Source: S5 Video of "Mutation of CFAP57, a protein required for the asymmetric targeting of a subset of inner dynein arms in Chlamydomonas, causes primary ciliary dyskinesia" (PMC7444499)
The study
The authors examine what CFAP57, a protein of motile cilia, does in ciliary beating, using nasal cells from a person with a CFAP57 variant, cultured human airway cells and Chlamydomonas mutants.

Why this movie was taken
It belongs to the knockdown experiment. Primary human tracheobronchial epithelial cells (hTEC) from donors were transduced with lentivirus carrying an shRNA against CFAP57 (which sequence is not stated) and differentiated at an air-liquid interface; companion movies show cells given a non-targeted shRNA. The file caption says these are CFAP57-silenced cells, but the main text cites the video numbers the other way round, so the treatment is not fully certain. For waveform analysis, cells were lifted off their membranes and imaged on slides. Single panel, greyscale transmitted light, no fluorescent marker. 256 frames, described as normal speed; the methods give 120 or 200 frames/s for airway-cell videos, without saying which applies here. No clock or scale bar.

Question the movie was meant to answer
How do the cilia of these cells move, and what is the shape of their beat?

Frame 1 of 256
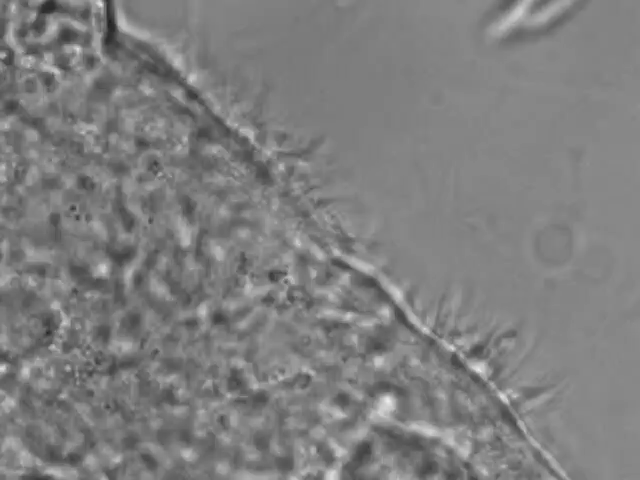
The living part here is a lifted sheet of human airway epithelium, seen side-on along its free, apical border. Multiciliated cells project motile cilia from that border into the fluid, while the granular mass behind it is overlapping cell bodies. Each motile cilium normally contains a 9+2 axoneme: dynein arms use ATP to slide neighbouring doublet microtubules, and linkers turn that sliding into bending. Outer arms mainly set beat frequency and power, and inner arms shape the bend. In healthy airway, a fairly straight effective stroke and a curled recovery stroke move mucus in one direction. CFAP57 has been linked in other work to placing a subset of inner arms, so its loss might change waveform more than stop beating. The movie tests this, if these are indeed silenced cells.

The cells have differentiated far enough to build cilia, which stand in separate tufts along the border with barer stretches between; those could be non-ciliated cells or cilia out of focus. Within the lower tufts some cilia are upright and others lean or curve along the surface, so they are caught in different postures. That would fit different beat phases or uneven orientation. One frame cannot show whether they move, how fast, or with what bend.

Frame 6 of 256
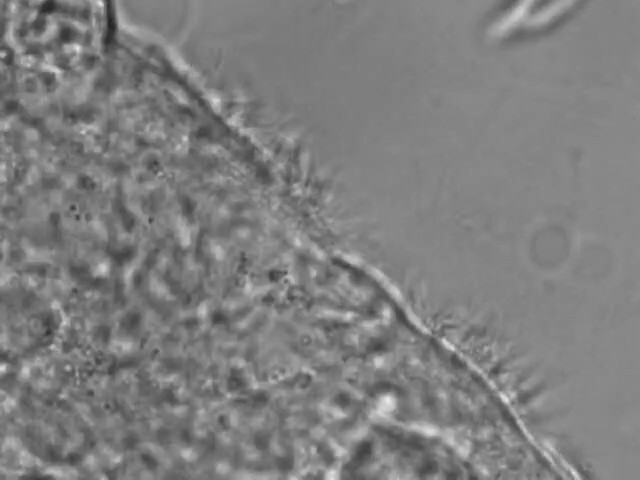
The cilia are beating: over five frame intervals, about 25–42 ms at the possible frame rates, they keep changing angle and curvature while the cell bodies and apical border behind them stay put. That rules out drift of the sheet and points to active bending, so their dynein motors are working, whatever the knockdown status.

In the lower tuft, tall, spread shafts give way to a shorter, more even fringe, probably because some cilia have bent toward the surface or out of the focal plane. In the middle tuft, the leaning bundles rearrange step by step and several cilia end up steeper. Neighbouring tufts change differently, so they are probably at different beat phases. Healthy airway cilia beat at roughly 10 Hz in other work, so this would be only part of one cycle; neither frequency nor a complete bend can be read yet.

The mixed postures in the first frame therefore at least partly reflect beat phase.

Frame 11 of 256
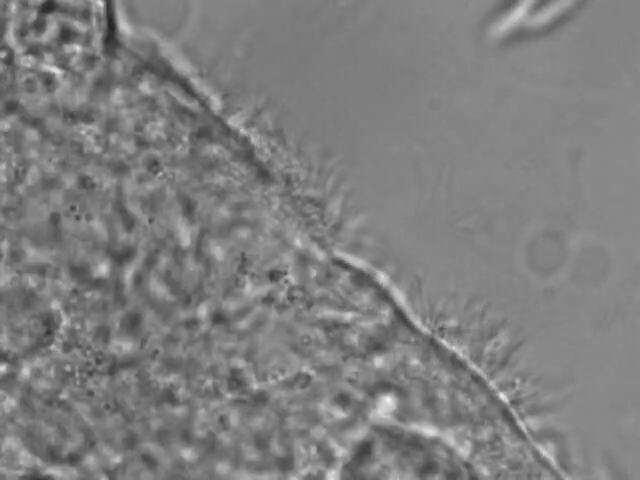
The two main tufts are now moving in opposite senses, which supports the earlier reading that they beat at different phases. In the lower tuft, the short fringe rises over the first three or so frames into long, spread, partly curved shafts, which stay extended to the end of the interval. In the middle tuft, the steep shafts drop toward the apical surface, and cilia at its lower edge then stand up again. The cell bodies stay nearly still, so the axonemes are producing these bends.

The lower tuft has gone from tall to short to tall in about ten frames (50–83 ms). If that is one cycle, the rate is about 12–20 Hz; but cilia are upright in both strokes, so it could be only half a cycle, giving about 6–10 Hz. Either way, dynein-driven sliding is reversing rhythmically. Overlapping shafts still hide which sweep is the effective stroke, so a CFAP57-related waveform change cannot yet be judged.

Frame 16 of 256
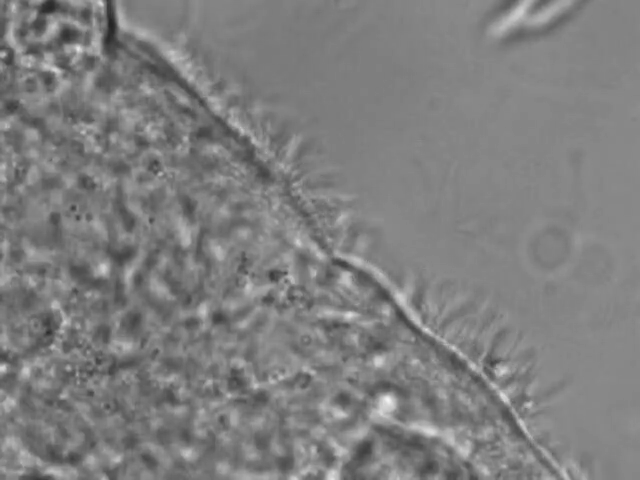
The lower tuft is still in its extended phase, and this weakens the faster rate I suggested. A regular ten-frame cycle would have returned it to a short fringe by now, but its cilia remain tall. A slower beat, or one with a long extended phase, fits better. Between frames 11 and 13 these cilia line up into taller, more parallel shafts. They then keep moving at nearly the same pace, fanning out with some shafts arched by the end, while those nearer the middle tuft carry their outer parts toward it. The tall phase is therefore not a pause: the axonemes are still bending through it.

The middle tuft has risen again into spread, fairly straight shafts. Along the upper border, which looked nearly smooth, a short fringe of cilia appears from about frame 13. At least that barer stretch is ciliated, its cilia probably having been bent low or out of the focal plane. All three regions now have raised cilia, so the earlier opposition between tufts is not a fixed phase relation. Knockdown status still cannot be inferred.

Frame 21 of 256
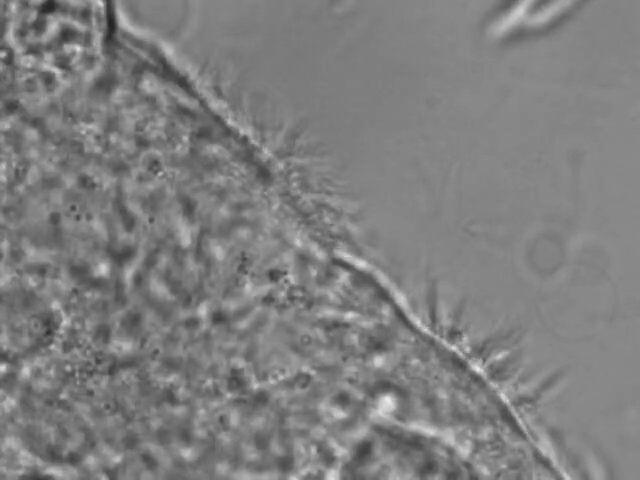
The lower tuft is still beating, but its cilia no longer move as one group. The loosely arched fan leans away from the middle tuft over the first two or three frames. It then separates into a few straighter, pointed bundles, while one shaft group at the near end, beside the bulging border, is still tilted toward the middle tuft at frame 21. A patch of tangled shafts near the bases shifts toward that end, which probably means neighbouring cilia reach their low, bent posture in succession. This hints at a local phase gradient, but one pass cannot establish a metachronal wave.

The uniformly short fringe of frame 6 has not returned in 15 frames (75–125 ms). If it marks a repeating phase, the beat is below about 8–13 Hz; if phases are dispersing, the tuft's height is a poor clock.

The middle tuft's coarse shafts become a finer, more even fringe, and arched cilia become clearer at the border's lowest visible edge. The waveform remains unresolved, so no CFAP57 effect can be assigned.

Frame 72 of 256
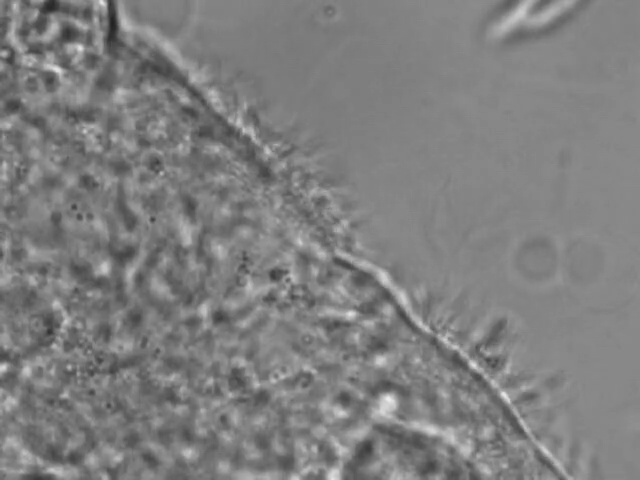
The epithelium is still beating steadily, and the lower tuft now gives a usable rhythm. Its central cilia stand as bundles at frame 52, spread into tall, fairly parallel shafts by 57–59, sweep away from the middle tuft and fold into a low, tangled fringe by 65, then rise into bundles close to the starting posture by 72. That is one cycle in roughly 20 frames, or about 6 Hz at 120 frames/s and 10 Hz at 200. The arrangement of frame 6 also came back most closely at 27–28, 21–22 frames later, so my 12–20 Hz option is very unlikely for this tuft.

The rising bundle of 68–73 travels back toward the middle tuft, and by 72–73 its shafts run low from the base and then turn upright. The bases therefore lead and the outer parts trail, as in a recovery bend. This strong folding shows that dynein-driven sliding still makes large, reversible bends; these cilia are neither stiff nor flickering. At frame 65 curled shafts occupy most of the tuft almost together, so the travelling phase gradient I suggested earlier gains no support. The middle tuft and upper border remain ciliated.

Overlapping shafts still hide individual waveforms, and a subtle inner-arm defect could coexist with this near-normal rate.

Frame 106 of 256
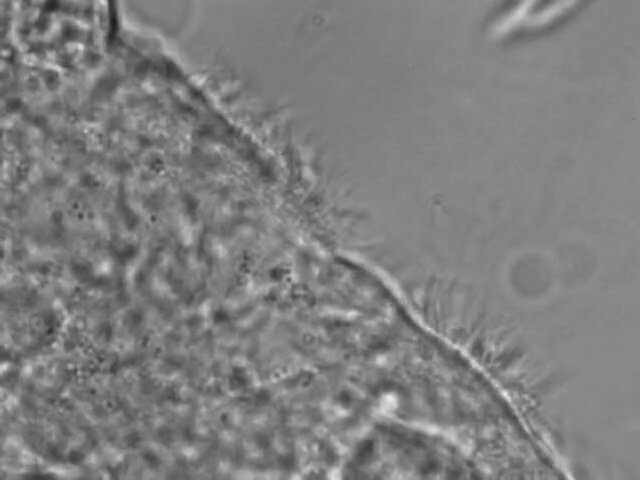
The epithelium keeps up its beat, with no sign of cells losing motility, but its regions do not share one rhythm. Over the movie so far the lower tuft repeats about every 20 frames at its centre and far end and 22 nearest the middle tuft (roughly 5.5–6 or 9–10 Hz). The middle tuft repeats about every 24 (5 or 8 Hz), and the short cilia of the upper border about every 12 (10 or 17 Hz). A patch just inside the bulging border between the tufts also flickers about every 20–22 frames, probably cilia beating out of the focal plane. Each rhythm is stable, so dynein activity is switching regularly but at a local pace.

The lower tuft itself is not in step. Around frames 93–96 its central cilia are tall while those nearest the middle tuft are short and tangled. By 103–106 this has reversed: the near-end cilia stand tall and fairly straight, and curled shafts crowd the centre. From 99 to 106 the curled patch shifts toward the near end, as it did earlier, but cilia with different periods drift in and out of phase, so this need not be a travelling wave.

These staggered phases blur individual waveforms, so a CFAP57-related bend defect remains untested.

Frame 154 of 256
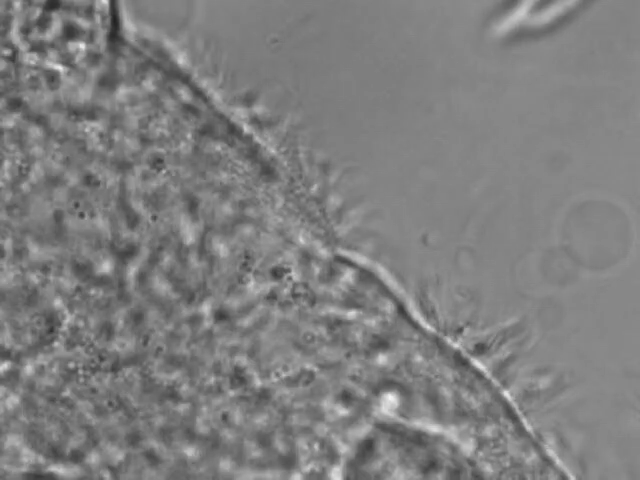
The epithelium has held its rhythms through two more cycles of the lower tuft. At frame 154 its far end repeats its posture of 132–134, 20–22 frames earlier, while its near end best repeats 131, 23 frames earlier. The cycle is therefore still about 5–6 or 9–10 Hz, and the two ends continue to keep slightly different time; dynein cycling shows no sign of running down.

This cycle gives a provisional stroke order. Central cilia are low and curled at 141–144, then uncurl into tall, nearly parallel shafts by 147. Those on the side nearer the middle tuft stay extended while sweeping away from it through about 154. The near end shows the next step: its shafts tilt toward the middle tuft at 134–136, swing away, and by 139–141 curl into C-shaped hooks with their outer parts pointing away. An extended sweep away from the middle tuft followed by a curled return would fit effective and recovery strokes. Overlap prevents tracing one shaft, so a subtle CFAP57-related bend defect remains possible.

Curled shafts appear at the near end at 141–144 and linger at the far end until about 149. This is the opposite order to frames 99–106, as expected if neighbouring groups drift in phase, so the phase gradient has no settled direction.

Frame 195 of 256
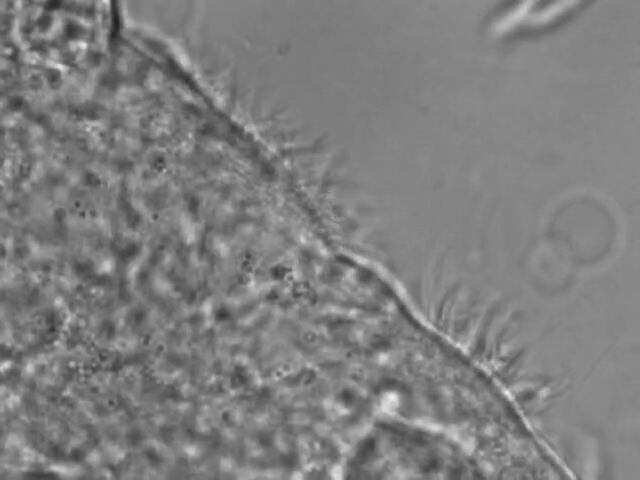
The epithelium is still beating vigorously, and this cycle refines the stroke order I proposed at frame 154. A pointed bundle in the centre of the lower tuft leans away from the middle tuft at 177–178, stands upright by 180, tilts toward the middle tuft by 181–182 and has gone by 183. It is therefore travelling back toward the middle tuft, so it belongs to the return, not to the sweep away. At the near end, cilia sweep away around 184–186 and then hold a C-shaped hook, outer parts pointing away, until about 192; by 193–195 many have opened into tall, fairly straight shafts. A shaft returning while its tip lags is what a recovery bend moving from base to tip would produce, so the axonemes probably still build that bend, although no single cilium can be followed.

The lower tuft as a whole repeats less exactly than its parts. Its frame 154 arrangement is best matched at 177–178, 23–24 frames later, and frame 195 only weakly resembles 174–175, although near end, centre and far end repeat about every 23, 22 and 21 frames. Cilia drifting in relative phase would cause this without any slowing. Curled patches appear at several sites, so the phase gradient still has no clear direction, and no CFAP57 defect can be assigned.

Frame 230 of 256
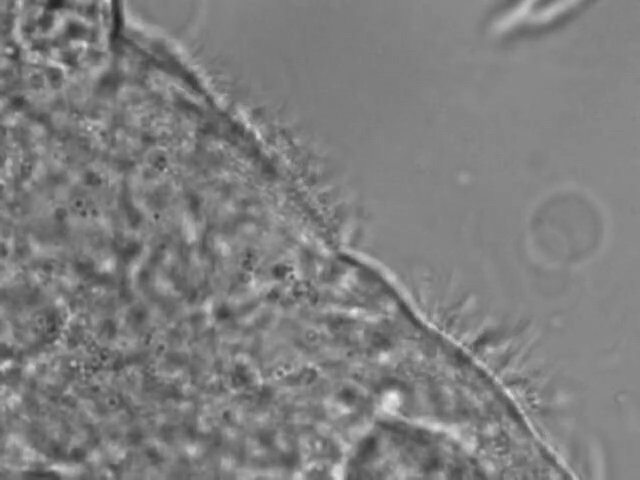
The epithelium still beats without visible loss of amplitude, so dynein-driven sliding has been sustained throughout. At the lower tuft's far end, curled cilia at frame 210 extend into fine shafts by 220–225 and curl again at 230, consistent with a cycle of about 20–21 frames. The near end shows its stroke more clearly than before. Its cilia form C-shaped hooks with outer parts pointing away from the middle tuft at 209–214, and open by 217. They then lie as straight shafts tilted toward the middle tuft, very low by 221–225, and swing away around 227–230. Straight cilia lying low toward the middle tuft and curled cilia are thus two different phases, so height alone cannot time this end.

Central cilia return toward the middle tuft at 222–226 with a sharp bend close to the base and their outer parts trailing. They then straighten and sweep away by 227–230, which supports the proposed recovery bend. Curled patches appear successively farther from the middle tuft between 220 and 230, opposite to the travel at frames 99–106; with neighbouring groups keeping different periods, this is not an established metachronal wave.

The middle tuft's lower fringe at 230 is probably just phase, since it was taller at 217. Any CFAP57 effect remains unresolved.

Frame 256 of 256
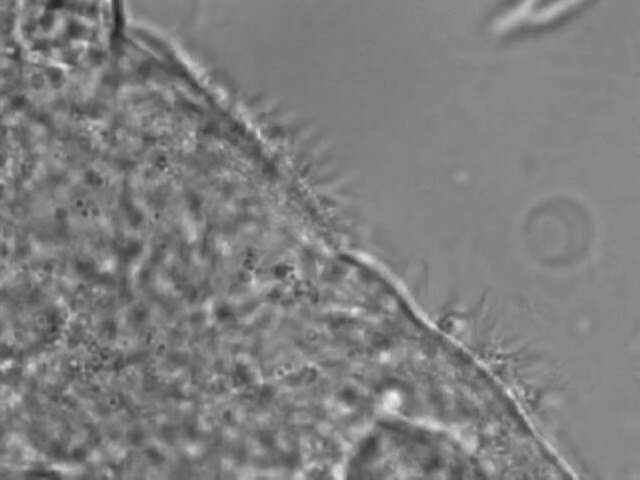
The epithelium ends the movie beating as it began, and the lower tuft's near end can now be timed by its curl. Hooked cilia there at frame 234 give way to fairly straight shafts that tilt toward the middle tuft from about 239 to 249, rise and swing away from it at 250–253, and form a tight hook again by 256. That cycle of about 22 frames is roughly 5.5 or 9 Hz, close to the earlier estimates, and it is the clearest single pass of the proposed order: straight sweep away, curl, return. Central cilia with a recovery-like bend recur at 242–245, about 20–22 frames after those at 222–225, and again straighten afterward.

At 256 the near end, centre and far end all hold curled cilia, which weakens the outward travel seen up to frame 230. The middle tuft's return to spread shafts confirms its low fringe was a beat phase.

These axonemes clearly sustain large, rhythmic bends. If CFAP57 is depleted here, its loss does not stop beating, but a subtle waveform defect would need single-cilium tracing against controls.

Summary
Motile cilia of this lifted human airway epithelium beat from the first frames to the last, over about 1.3 or 2.1 s (256 frames at 200 or 120 frames/s), with no loss of amplitude. Movement like this is normally driven by axonemal dyneins, which use ATP to slide doublet microtubules while linkers turn sliding into bends. The regions keep different, stable rhythms. The lower tuft repeats about every 20–21 frames at its centre and far end and 22–23 nearest the middle tuft; the middle tuft repeats about every 24, and the upper border about every 12. At 200 frames/s these are about 10, 9, 8 and 17 Hz; at 120, about 6, 5, 5 and 10 Hz. In the lower tuft, straight shafts tilted toward the middle tuft sweep away from it and fold low. They then curl into hooks and return with outer parts trailing, often gathered as pointed bundles, before straightening again. Parts of this tuft were often out of step and curled patches favoured no consistent direction. Groups with different periods drift in relative phase, so no steady metachronal wave was established.

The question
The movie answers this partly. The cilia make large, reversible, rhythmic bends; they are neither immotile nor stiff. Frames 234–256 at the lower tuft's near end best show the order: hook, straight shafts tilted toward the middle tuft, sweep away, hook again. Frames 52–72 and 177–195 show the returning bundles. That fits effective and recovery strokes, but assigning them is my inference: outer parts do not move consistently faster one way than the other. Overlapping shafts prevent any cilium from being traced from base to tip. Video S6 is this same recording slowed tenfold, and its caption, which also calls these cells CFAP57-silenced, reports reduced curvature; I could not measure curvature reliably here. S6 holds two new images in every three frames, which fits 200 frames/s if that file plays at the usual 30. In the control recording (S3), cilia at four sites repeat every 13–14 frames, so most cilia here are slower and less uniform if both were filmed at one rate. With one recording each and some doubt about treatment, this cannot be assigned to CFAP57 loss.

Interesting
1. Neighbouring stretches of one sheet beat at about 12, 20–23 and 24 frames per cycle throughout. Each cell's cilia may set their own pace, with too little coupling to entrain neighbours; uneven knockdown between cells is one possible reason. The different periods are clear; the cause is a guess. Test: map beat frequency cell by cell against CFAP57 staining, in control and silenced cultures.

2. The bulging border between the middle and lower tufts shows no distinct shafts of its own in focus, although near-end cilia lie over it. Yet a patch just inside it flickers every 20–22 frames, and another inside the upper border does so every 21–22. These are probably cilia beating above or below the focal plane, so the bulge need not be a non-ciliated cell. Moderately sure. Test: focal stacks with acetylated tubulin and secretory-cell markers.

3. Rounded bodies in the fluid drift, overlap and change focus beside the lower tuft; one moves toward it until about frame 110. The cilia may stir or recirculate fluid here rather than carry it away. Low confidence, because bodies overlap and the whole field drifts: an out-of-focus object away from the sheet shifts partly with it, so the sheet's slow creep may be slide movement. Test: tracer beads near beating and arrested cilia.

